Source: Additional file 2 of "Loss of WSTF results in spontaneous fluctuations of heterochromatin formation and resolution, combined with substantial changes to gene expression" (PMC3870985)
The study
The authors disrupt the BAZ1B gene, which encodes the chromatin-remodelling protein WSTF, in hTERT-RPE1 cells (a telomerase-immortalised, diploid, female human retinal pigment epithelial line) with zinc finger nucleases, and examine what this does to chromatin, to the cells and to gene expression.

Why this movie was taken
To follow heterochromatin and cell fate in living knockout cells, which fixed and stained cells cannot show. The cells are BAZ1B -/- clone D5 (both alleles targeted), transiently transfected with HP1β-GFP (green), a tagged heterochromatin-binding protein; brighter areas have more HP1β-GFP. The movie starts with a cluster of three labelled nuclei. Single panel, spinning disk confocal, 40X, one image every 5 min for 21 h 50 min. No clock or scale bar is printed. The authors note that frequent illumination may slow the cells. No control cells are shown in this movie.

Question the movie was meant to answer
What happens over time to knockout cells expressing HP1β-GFP, and to the distribution of the HP1β-GFP signal in their nuclei?

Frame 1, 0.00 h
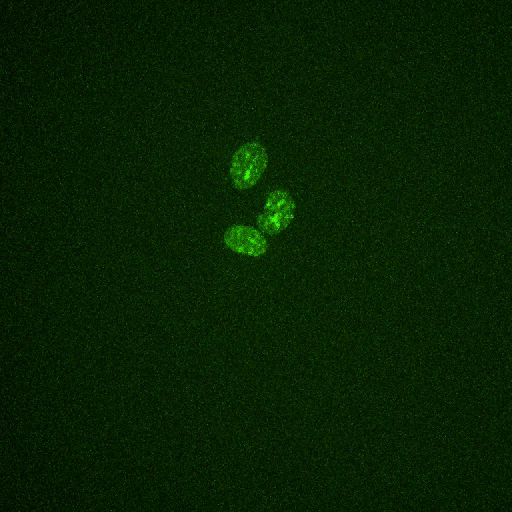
These RPE1 cells lack WSTF, which normally partners the ATPase SNF2H in the WICH remodelling complex. In other cell types, PCNA brings WICH to replication sites, where it is thought to keep newly copied chromatin accessible; depleting WSTF there increased heterochromatin and HP1 binding. HP1β reads methylated lysine 9 of histone H3 through its chromodomain, and its dimers help hold chromatin compact. It exchanges within seconds, so HP1β-GFP foci mark regions rich in binding sites rather than fixed deposits. The movie asks whether that pattern, and the cells carrying it, stay stable without WSTF.

At the start, all three labelled nuclei are in interphase: each confines HP1β-GFP within a defined boundary, with no condensed chromosomes. The protein forms foci on a weaker nucleoplasmic pool, but the cells differ. Two nuclei concentrate it in a few strong patches, while the third, a smooth oval, spreads it more evenly through finer foci. Cell-cycle stage or expression level could explain this. The middle nucleus has a side lobe, perhaps a deformed envelope or an earlier faulty division, although an overlapping small nucleus is possible. Untransfected neighbours and cell bodies are invisible, and without controls no feature can yet be assigned to WSTF loss.

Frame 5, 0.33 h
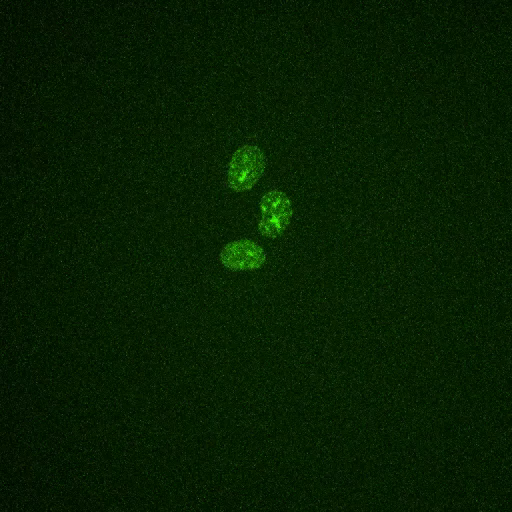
The chromatin landscape holds steady while the cells move and reshape their nuclei. In the two nuclei with strong patches, the main HP1β-GFP foci keep roughly their places for 20 minutes. Because HP1β exchanges within seconds, this persistence probably reflects stable underlying chromatin that new molecules keep rebinding, with no sign yet of redistribution.

The smooth oval nucleus shifts away from its lobed neighbour, opening a gap, and its long axis turns by roughly 20 degrees. RPE1 cells are motile, so crawling is likely, though microtubule motors and actin pulling on the envelope through LINC complexes could move or turn the nucleus within a stationary cell; cell edges are not visible.

The lobed nucleus draws its bulge into a bean-like outline with a shallow notch. The lobe stays attached beside the same strong focus, which favours one deformable nucleus over an overlapping second one. Changing cytoskeletal forces or slight rotation could explain this. All three remain in interphase.

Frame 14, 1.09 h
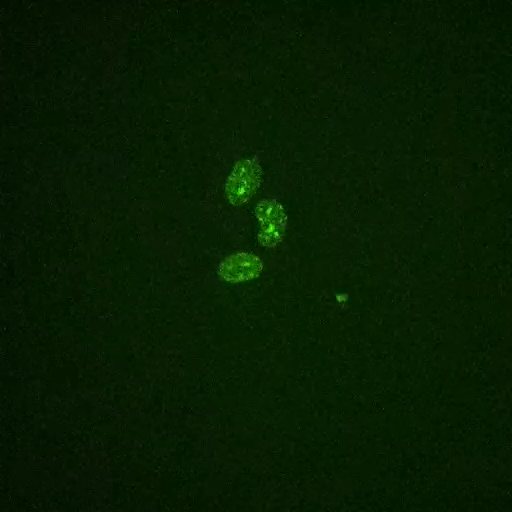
The nuclei keep their heterochromatin organisation while one envelope is progressively deformed. The lobed nucleus deepens its notch into a clear kidney shape, most visibly by 1.09 h, and its strongest HP1β-GFP focus stays beside the indentation. Because lobe and body remain continuous, bending of a single nucleus is still the best reading. Microtubules around a centrosome, or actin pressing on a locally soft lamina, probably push the envelope in; neither is labelled, and nothing ties this to WSTF loss.

The upper nucleus retains its elongated central focus. The oval nucleus now shows discrete foci too, so its earlier evenness was partly image noise rather than a different chromatin state. It tilts by 0.50 h and partly turns back by 1.09 h, consistent with fluctuating cytoskeletal torque. All three shift largely together, suggesting stage drift more than crawling.

None enters mitosis or dies. A small fluorescent body appears abruptly away from them at 1.09 h; it is much smaller than a nucleus, and its origin is unclear.

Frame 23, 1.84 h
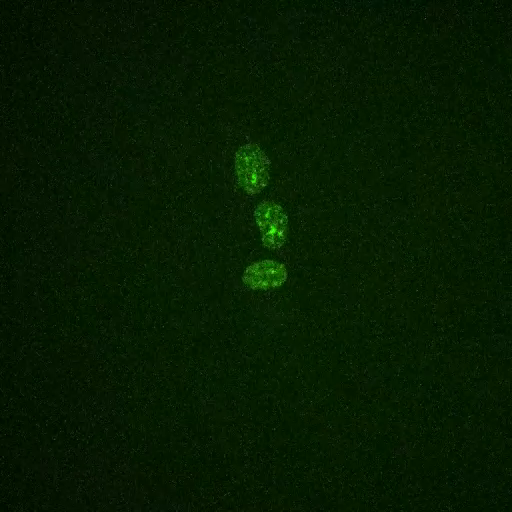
The three nuclei now move independently, while each keeps its heterochromatin pattern. The oval nucleus travels about half its own length and comes to lie beneath the lobed nucleus, which hardly moves; the upper nucleus shifts the other way and turns by roughly 30 degrees. Stage drift cannot explain these differences, so crawling of the cells or cytoskeletal transport of nuclei within them is likely. The upper nucleus carries its elongated HP1β-GFP focus round with it, suggesting that envelope and chromatin turn as one mechanically coupled body.

The lobed nucleus keeps its notch for much of the interval, then partly fills it by 1.84 h, with its strongest focus still nearby. The deformation is thus at least partly reversible, favouring changing outside forces on an elastic nucleus over steady progression towards fragmentation.

All three remain in interphase. The small fluorescent body vanished within five minutes, so it was probably floating debris rather than a persistent product of these cells.

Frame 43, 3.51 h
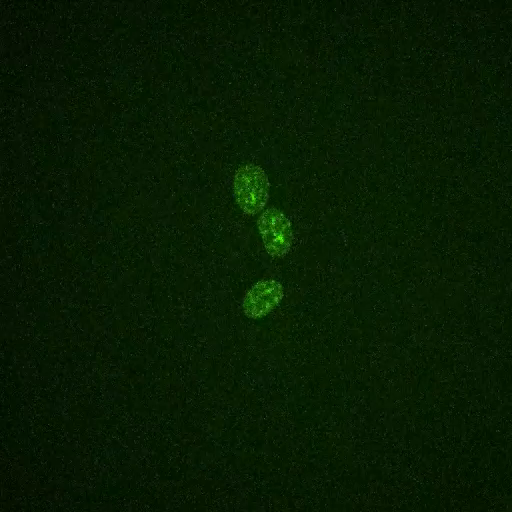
The upper nucleus begins to lose its concentrated heterochromatin signal, while the lobed one regains an almost smooth outline. From about 2 h the upper nucleus's elongated HP1β-GFP focus stays visible but fades: its brightest chromatin falls from about 2.4 to 2.0-2.1 times the nucleoplasm by 3.51 h. The other two show no such decline, and edge sharpness and total signal hardly change, so bleaching or general defocus is a poor explanation. Some HP1β has probably left that domain for the nucleoplasm, although the domain could also be moving out of the optical section.

The lobed nucleus's notch returns around 2.4 to 2.7 h, then fills. Its strongest focus persists throughout, so that chromatin domain did not depend on the fold beside it. This recovery strengthens the case for a single elastic nucleus, probably relaxing as cytoskeletal pressure eases.

The upper nucleus moves about 40% of its length towards the lobed one until they nearly touch, while the oval nucleus draws away and turns by roughly 35 to 40 degrees, mostly after 2.9 h. Unequal displacements again indicate cell crawling or nuclear transport, perhaps with some shared drift. No nucleus enters mitosis or dies.

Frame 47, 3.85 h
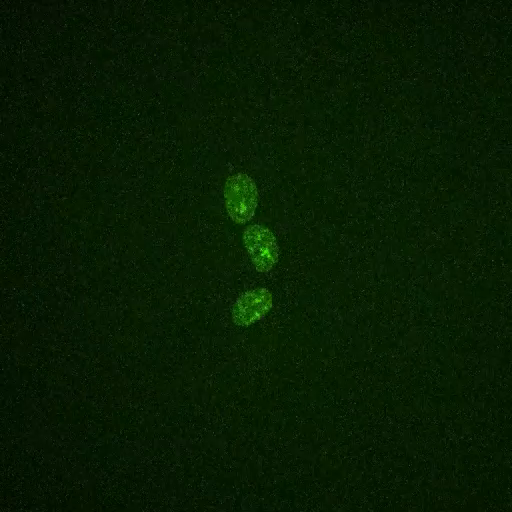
The heterochromatin pattern holds in all three interphase nuclei, and the change here is mainly in position. The upper and oval nuclei shift by almost the same distance in the same direction, so most of the motion is probably stage drift, or the cells being carried together, rather than independent crawling. The formerly lobed nucleus moves further, most clearly in the last five minutes. It separates slightly from the upper nucleus and approaches the oval one, so some cell migration or cytoskeletal transport of the nucleus probably adds to the shared shift.

That nucleus keeps its strongest HP1β-GFP focus and a nearly smooth outline, with at most a shallow concavity on one side. The deep fold has not returned, which supports elastic recovery over progressive fragmentation. The upper nucleus retains its elongated focus. The oval nucleus shows a few foci near its edge more sharply by 3.85 h, but a small change in focal plane could explain this, so it is not evidence of HP1β redistribution.

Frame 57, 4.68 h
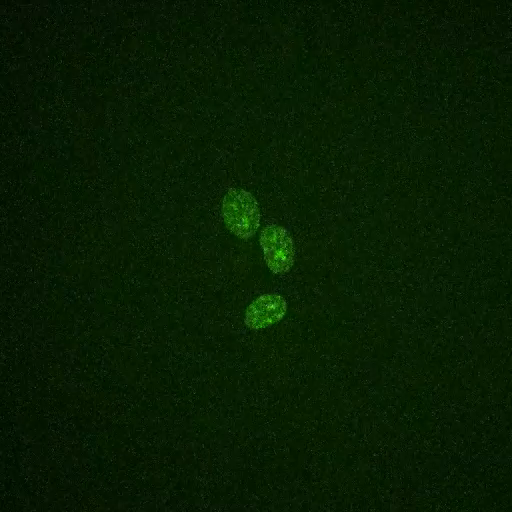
Heterochromatin foci now weaken in two of the three nuclei. The upper nucleus's elongated HP1β-GFP focus goes on fading, and the formerly lobed nucleus's patches start to follow: its brightest chromatin falls from about 2.4 to about 2.0 times the nucleoplasm, though its strongest focus remains obvious. The oval nucleus keeps its finer foci at unchanged contrast in the same frames. Bleaching would dim foci and nucleoplasm alike, and edges have not blurred, so partial release of HP1β into the nucleoplasm is the likeliest reading; rotation of the patches out of the optical section is less likely but possible.

The upper nucleus also broadens by roughly a tenth without shortening, probably flattening as its cell spreads. Flattening alone would thin foci and nucleoplasm together, so it does not easily explain the lost contrast.

The three nuclei take different paths. The upper one advances about a third of its length, mainly after 4.1 h, and tilts slightly, while the formerly lobed nucleus moves almost at right angles. The oval travels much the same way as the lobed one and turns by about 10 to 15 degrees. Stage drift cannot explain this divergence, so migration or cytoskeletal transport is likely. The formerly lobed nucleus regains a shallow concavity. All three remain in interphase.

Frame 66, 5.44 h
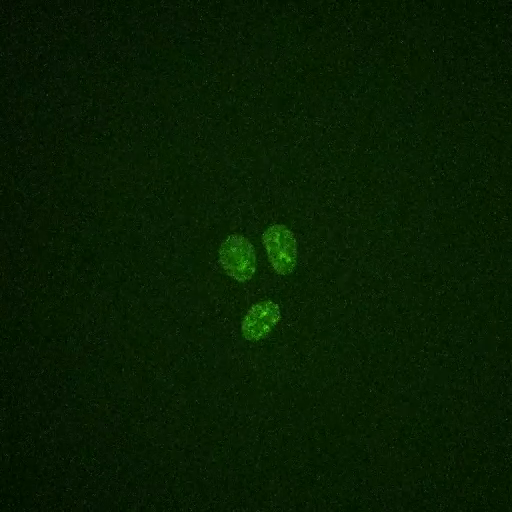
The foci of both weakening nuclei go on dissolving while one of the cells probably crawls. In the upper nucleus the HP1β-GFP focus is hard to pick out by 5.44 h, at about 1.7 times the nucleoplasm; a slightly brighter patch near its leading end in that frame is within frame-to-frame variation and is no recovery. The formerly lobed nucleus drops over the same 46 minutes from about 2.0 to under 1.8, though it keeps its shallow concavity and a recognisable strongest focus. Each keeps nearly all its signal, and the oval nucleus's fine foci stay crisp, so a shared loss of focus is unlikely and redistribution of HP1β into the nucleoplasm is favoured.

The upper nucleus advances by roughly three-quarters of its length, faster after 5.02 h, and draws level with the formerly lobed nucleus, which barely moves. Stage drift cannot explain this. If an RPE1 nucleus is about 15 to 20 µm long, the speed is roughly 15 to 20 µm/h, plausible for a motile epithelial cell, and so long a steady run favours whole-cell migration over repositioning inside a stationary cell.

The oval nucleus moves only slightly but turns by about 20 degrees, mostly after 5.0 h, suggesting cytoskeletal torque. All three remain in interphase.

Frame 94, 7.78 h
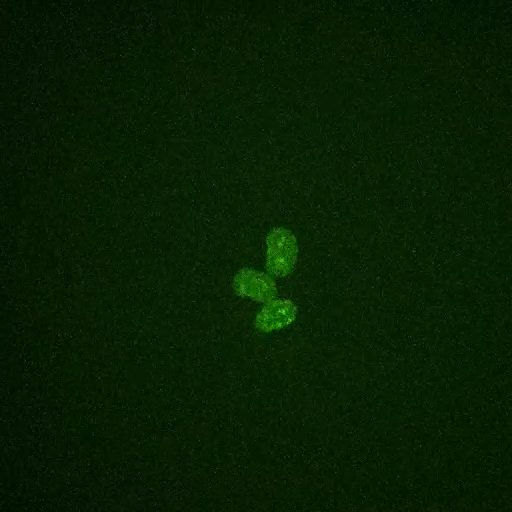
The upper, now migrating, nucleus finishes losing its HP1β-GFP foci, and its cell stalls between the other two. By about 6.3 h that nucleus is nearly uniform, its brightest chromatin only about 1.4 times the nucleoplasm against 2.4 early on. The formerly lobed nucleus levels off at about 1.6 to 1.7, with its strong patches reduced to soft spots. Since 2 h the brightest chromatin of both has dimmed by about 30%, while nucleoplasmic signal has risen slightly and total signal has changed by no more than about 6%. HP1β therefore seems to have spread from foci into the nucleoplasm rather than bleached. The oval nucleus keeps its fine foci through the same hours, so the loss is specific to individual nuclei. A single optical section cannot fully exclude patches leaving the plane, and later compression of the migrating nucleus may add a little.

The migrating nucleus advances about 60% of its length by 6.5 h while its long axis swings by roughly 60 degrees, then makes little progress. Crowding or contact inhibition of locomotion may be stopping it, but cell edges are invisible. The oval nucleus closes the last gap after 7.36 h. By 7.78 h their outlines meet, so the cells probably overlap or press closely together; nothing shows that nuclei or cells have fused. All three remain in interphase.

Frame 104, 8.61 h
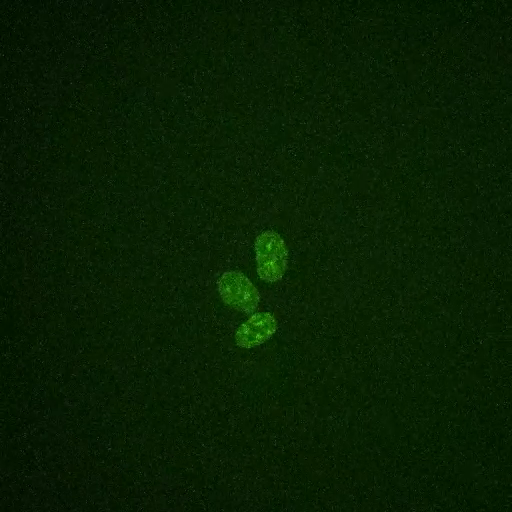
The cells loosen their cluster again, and the contacts leave no lasting connection between nuclei. The oval nucleus leads, shifting by almost half its length, and the migrating nucleus goes much the same way but less far. The formerly lobed nucleus moves least. Part of this shared shift could be stage drift, but the unequal distances open a clear gap between the migrating and formerly lobed nuclei after 8.2 h and leave the oval barely touching its neighbour. Crawling or nuclear transport probably adds the difference, perhaps as cells repel after contact, though their edges are invisible. The migrating nucleus also turns by roughly 30 degrees.

As it comes free, that nucleus regains about a fifth in projected area and shows small HP1β-GFP foci again, but only to about 1.6 times the nucleoplasm, far below its early 2.4 at the same projected area. Release from compression, which would bring foci into a flatter section, could explain this small return. It does not undo the earlier fading, so loss of strong foci still looks real, although modest reassembly cannot be excluded. The formerly lobed nucleus sharpens only slightly, and the oval keeps distinct foci. All three remain in interphase.

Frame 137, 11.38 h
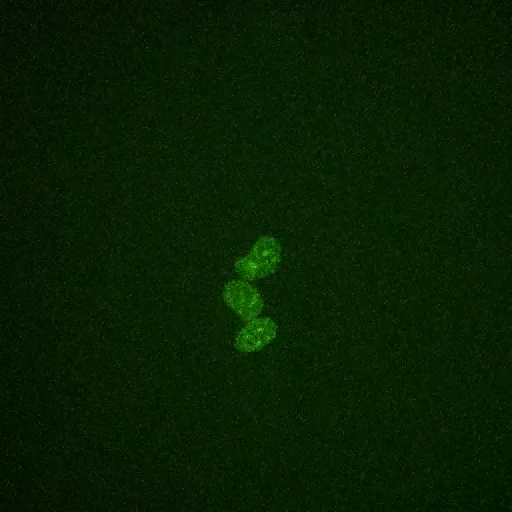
The formerly lobed nucleus bends again, this time in steps. It first shifts toward the migrating nucleus, which hardly moves, and closes the gap by about 9.5 h, so stage drift cannot explain the approach. From about 10.0 h its near end swings sideways while its long axis tilts by roughly 40 degrees. A notch then deepens until, by 11.38 h, a distinct lobe joins the main body through a broad neck. A strong HP1β-GFP focus lies in the lobe and another persists in the body, and their contrast rises slightly to about 1.8 times the nucleoplasm. The chromatin domains are thus carried along, and part of their earlier strength may be returning.

That the same nucleus folds, recovers and folds again supports cytoskeletal forces acting on a locally soft lamina, over an overlapping second nucleus. Contact with the neighbour may add pressure, though cell edges are invisible and nothing links this to WSTF loss.

The migrating and oval nuclei separate around 10.0 h and touch again by 11.38 h. The small foci of the migrating nucleus fade after about 10.8 h as its projected area shrinks by roughly a tenth, so crowding may again be hiding or dispersing them. The oval keeps its foci, slightly softer. All three remain in interphase.

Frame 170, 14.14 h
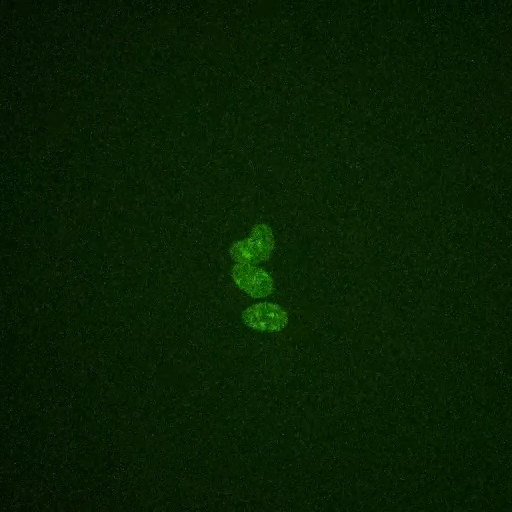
The formerly lobed nucleus stays folded and bends further, now sustaining the deformation instead of smoothing out. Its notch deepens by 12.71 h, eases somewhat by 13.72 h, then leaves a heart-like outline at 14.14 h as the lobe comes to form a larger share of the nucleus. This wavering suggests fluctuating cytoskeletal pressure on a soft lamina, perhaps with pressure from the abutting migrating nucleus. The lobe and body remain broadly joined, and the strongest HP1β-GFP focus persists in the lobe near the fold, so there is no sign of fragmentation or dispersal.

The oval nucleus rotates by roughly 40 degrees, mainly around 12.7 h and again after 13.7 h, and separates from the migrating nucleus. These two shift almost equally, so drift may explain their travel but not the rotation. The oval's foci are distinct, so their earlier softening did not signal lasting loss; the migrating nucleus remains more diffuse. All three are still in interphase after 14 hours, too short to show arrest when illumination may slow cycling.

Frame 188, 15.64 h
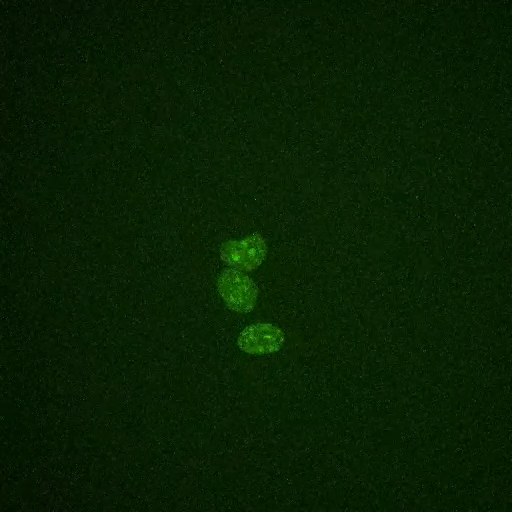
The formerly lobed nucleus reshapes again without breaking up. Its notch shallows by 14.64 h, the projecting end of its body draws in, and by 15.39 h the notch is clear again, with the lobe and body side by side. The indentation faces away from the migrating nucleus, so that neighbour is not directly denting it; cytoskeletal forces within its own cell remain more likely. One strong HP1β-GFP focus in the lobe and at least one in the body persist, with contrast close to that of the preceding hours, so neither new heterochromatin nor further loss is shown.

The migrating nucleus broadens by about a tenth, mostly by 15.0 h, and turns by roughly 25 degrees. Faint HP1β-GFP spots reappear at the same time, to about 1.5 times the nucleoplasm. It is regaining the projected area it had before being squeezed against its neighbours, so flattening as it comes free is likelier than growth, and may bring existing foci into view rather than form new ones. The oval nucleus rocks and moves away by nearly half its length, keeping its foci; unequal displacements favour migration beyond any drift. No nucleus enters mitosis or dies.

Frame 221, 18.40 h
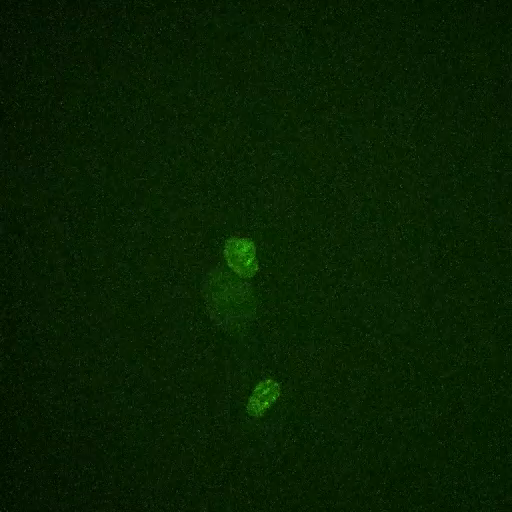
The migrating cell has probably entered mitosis. Its nucleus keeps faint HP1β-GFP foci until about 17.7 h, then by 17.90 h becomes smaller, rounder and nearly uniform. Within the next five minutes signal spills beyond it, and by 18.07 h the nuclear outline is gone: dim HP1β-GFP fills an elongated area with a tail reaching toward the oval nucleus, showing this cell's body for the first time. By 18.40 h the tail is drawn in and the area is round. This fits nuclear envelope breakdown releasing HP1β-GFP into the cytoplasm, followed by mitotic rounding of a spread cell. In other cells, Aurora B phosphorylates serine 10 of histone H3 at mitotic entry, releasing most HP1 from methylated lysine 9. Chromosomes are not labelled, so nuclear rupture in a dying cell remains possible, although orderly rounding argues against it. Division would decide.

The formerly lobed nucleus smooths into an oval by about 17 h, then shows a shallow side notch again, still with foci. The oval nucleus turns by about 50 degrees and travels over one nuclear length away, fastest between about 17.5 and 18.0 h, probably by cell crawling. It narrows by roughly a fifth on the way, as expected if its migrating cell squeezes or tilts it. Both stay in interphase.

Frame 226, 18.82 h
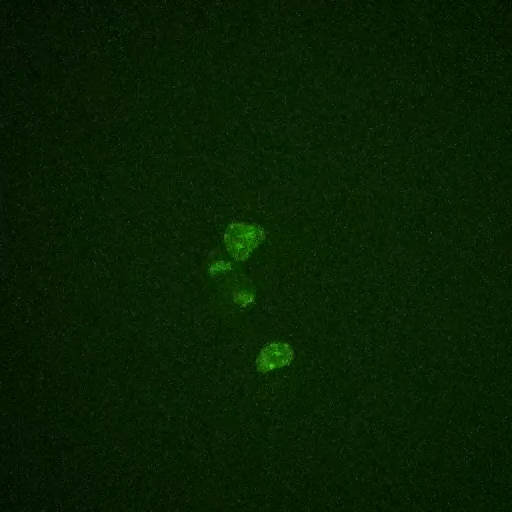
The migrating cell divides, so the loss of its nuclear outline by 18.07 h was mitosis, not the rupture of a dying cell. HP1β-GFP stays diffuse through the rounded cell until 18.74 h, then within five minutes gathers on two compact masses a little under one nuclear length apart, the clearer one a bar lying roughly crosswise to the line between them. This fits sister chromosome sets in late anaphase or telophase, about 50 minutes after HP1β-GFP first escaped the nucleus. Without a control, and with illumination that may slow cells, that duration cannot be judged.

In other cells, Aurora B moves to the spindle midzone at anaphase and phosphatases clear histone H3 serine 10, letting HP1 rebind methylated lysine 9; that would explain the abrupt return. Some signal remains between the masses, so recovery is incomplete. WSTF is therefore not essential for chromosome segregation or HP1β reloading here, although segregation errors would be hard to see.

The formerly lobed nucleus broadens into a blunt triangle, and the oval one turns and moves back toward the dividing cell, further than any shared drift. Both keep foci and remain in interphase.

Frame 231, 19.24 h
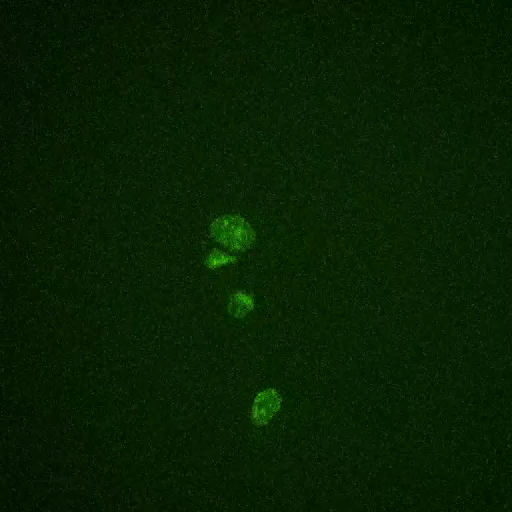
The divided cell is rebuilding two nuclei, each now holding its own HP1β-GFP. The haze left between the chromosome masses fades by about 19.0 h as both become compact, bright bars, so HP1β probably keeps rebinding chromatin while resealing envelopes import the rest. After 19.07 h one daughter's bar opens into a small, round nucleus, expanding away from its sister with signal strongest on the opposite side. This fits uneven chromatin decondensation, although tilt could contribute. The other becomes a wedge beside the formerly lobed nucleus. The sisters separate by roughly 30% more, mostly after 19.07 h, as expected for late telophase; cytokinesis itself is invisible. Neither has clear interphase-like foci yet, and no lagging chromatin is evident.

The formerly lobed nucleus smooths from triangle to oval. The oval nucleus reverses course, travelling over one nuclear length away from the dividing cell and turning by roughly 30 degrees. The other nuclei do not share this, so rapid migration or nuclear transport is likely, rather than drift.

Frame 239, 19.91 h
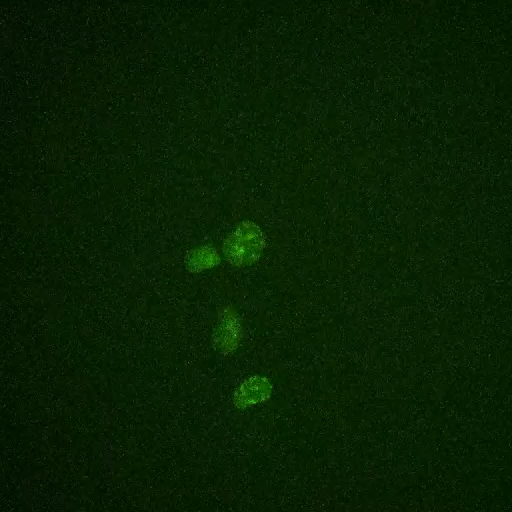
The two daughter nuclei are expanding into early G1. In 40 minutes each grows to between one and a half and two times its projected area while its HP1β-GFP becomes dimmer per area, as expected if mitotic chromatin decondenses, import swells the nucleus and the spreading cell flattens it. The total signal in each rises by roughly a third or more, so the nuclei are probably still importing HP1β-GFP, or coming more fully into the optical section, rather than merely diluting a fixed amount. The daughter beside the formerly lobed nucleus fills out from a wedge to a blunt oval. Its sister elongates quickly, becoming pear-shaped by 19.49 h with its narrow end toward the other daughter, and later grows fainter, perhaps partly from defocus. Pulling through the cytoskeleton as the cells part could cause this taper. The sisters separate by a further 50 to 60%, with no visible chromatin bridge or micronucleus. Both still lack strong foci, so interphase-like heterochromatin clustering lags behind HP1β reloading.

The formerly lobed nucleus turns or reshapes its long axis and keeps distinct foci. The oval nucleus also keeps its foci, rotates by roughly 30 to 35 degrees and, mostly after 19.57 h, moves back toward the daughters by about half its length.

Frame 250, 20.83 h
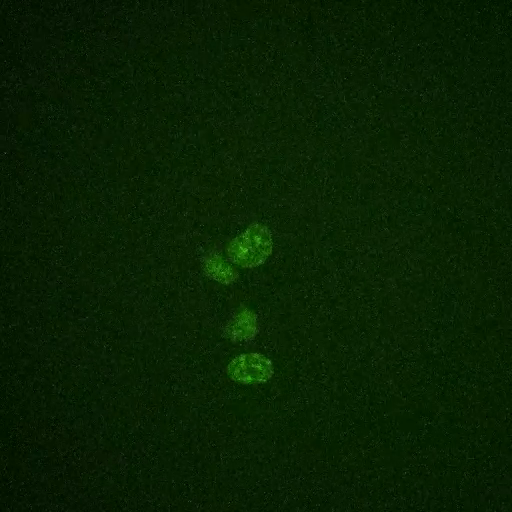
The daughter nuclei have stopped their rapid expansion and are now mainly being reshaped and moved. About two hours after anaphase, HP1β-GFP is still diffuse and dim in both, with no strong foci, so any clustering of heterochromatin remains slow or weak. Their parent was also diffuse for hours, and part of each daughter may lie out of focus, so this is not evidence of a WSTF-dependent delay.

The pear-shaped daughter loses its taper, broadening by 20.41 h and then becoming more compact. A pull between the separating cells may have eased, although tilt could explain the smaller outline. Its sister swings its long axis by roughly 60 to 75 degrees and presses against the formerly lobed nucleus. The sisters come about 20% closer together, so their separation was not one-way.

The oval nucleus approaches the nearer daughter by about half its own length, turns by roughly 30 degrees and regains about a quarter in projected area, returning to the size it had before its long excursion. Its narrowing was therefore reversible, probably squeezing or tilting of the nucleus while its cell migrated. It and the formerly lobed nucleus keep distinct foci and remain in interphase.

